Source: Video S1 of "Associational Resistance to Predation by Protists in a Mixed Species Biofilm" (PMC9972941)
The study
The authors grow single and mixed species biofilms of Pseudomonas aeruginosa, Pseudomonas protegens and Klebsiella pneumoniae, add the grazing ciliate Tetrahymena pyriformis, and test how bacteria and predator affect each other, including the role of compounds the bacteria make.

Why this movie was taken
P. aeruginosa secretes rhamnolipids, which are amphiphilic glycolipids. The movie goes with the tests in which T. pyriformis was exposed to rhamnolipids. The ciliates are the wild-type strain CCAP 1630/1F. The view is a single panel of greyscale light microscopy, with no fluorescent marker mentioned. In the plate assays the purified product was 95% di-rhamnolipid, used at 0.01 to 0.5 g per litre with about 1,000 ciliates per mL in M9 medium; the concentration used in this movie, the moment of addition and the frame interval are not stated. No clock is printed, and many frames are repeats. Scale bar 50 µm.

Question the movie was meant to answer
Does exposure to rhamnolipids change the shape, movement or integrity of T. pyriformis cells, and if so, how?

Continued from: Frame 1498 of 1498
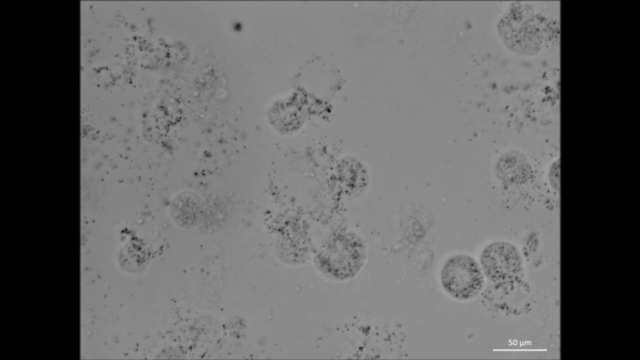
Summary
*Tetrahymena* normally swims with cilia, keeps its pear shape with a cortex of alveolar sacs and microtubules, and expels osmotic water through its contractile vacuole. No clock or frame interval is given, so times are frame numbers. At first several ciliates swim through the field beside probable remains of lysed cells, and one cell that has stopped is already leaking at 37. Swimming becomes rare after about 151. Single cells then swim in, stop while still elongated and never leave (near 175–181, 325–337, 583–595, 880–886 and 952–958); others only sink in place. Breaches follow at about 205, 379 and 409–427 in cells that leak first and swell afterwards, then at about 703 (edge cell), 814–838, 916, 1018 and, in close succession, 1282–1430, mostly in cells already swollen. At 1498 one fully visible cell remains closed, swollen to about 40 µm, among draining bodies. The likely process is a surface made leaky and weak, so that water enters faster than the cell can remove it.

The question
The movie shows that all three features change. Movement: swimmers appear in most exposures up to about 151 and only singly afterwards, and at least four cells stop while still elongated and then lose shape or leak without moving off. Shape: tapered cells become spheres, for example the right-hand cell from about 27 to 43 µm wide (685–970). Integrity: membranes open and spill granules (193, 409, 802, 1078, 1462). In other work a membrane-active cobra cytotoxin also immobilised *T. pyriformis*, turned it spherical and then made it leak [PMC7290292], so this looks like a general response to membrane damage. Rhamnolipid damage to membrane and cortex fits all this. However, the movie shows no untreated control, dose, time of addition or recovery after washing, cilia are not resolved, and contact with the bottom could help to stop cells, so it cannot prove the cause.

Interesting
1. The order of failure shifts with time. The first four cells to breach leak before they swell, the second and third within about 50 frames of stopping. Later cells that could be followed, such as the right-hand and upper-right ones, swell closed for about 350–450 frames before opening. Perhaps free rhamnolipid falls as it binds cells and debris, so fast tearing gives way to slow permeability; differences between cells are another option. The orders are fairly sure, the mechanism is not. Test with fresh cells added at known doses, small and large fluorescent dextrans, and an osmolyte such as sucrose, which should reduce swelling but not direct tearing.

2. The rim outlasts the breach, and bodies recoil from about 42 to 34 µm after opening (1078–1264, 1462). In one cell a pale pocket forms at the flank (1264), balloons and bursts first. The cortex may survive the membrane and bear tension. Moderately sure. Test by labelling membrane and tubulin or epiplasmin together during lysis.

3. Cells stop while still elongated and closed: one swims over 100 µm between exposures (325–331), halts by 337 and leaks only at 379; the slim newcomer halts by 964 and is still closed at 1498. Ciliary membrane, calcium control or energy supply may fail before the cortex. The order is fairly sure, the cause tentative. Test with high-speed imaging of ciliary beat, calcium and membrane-integrity dyes at known doses, with untreated controls.

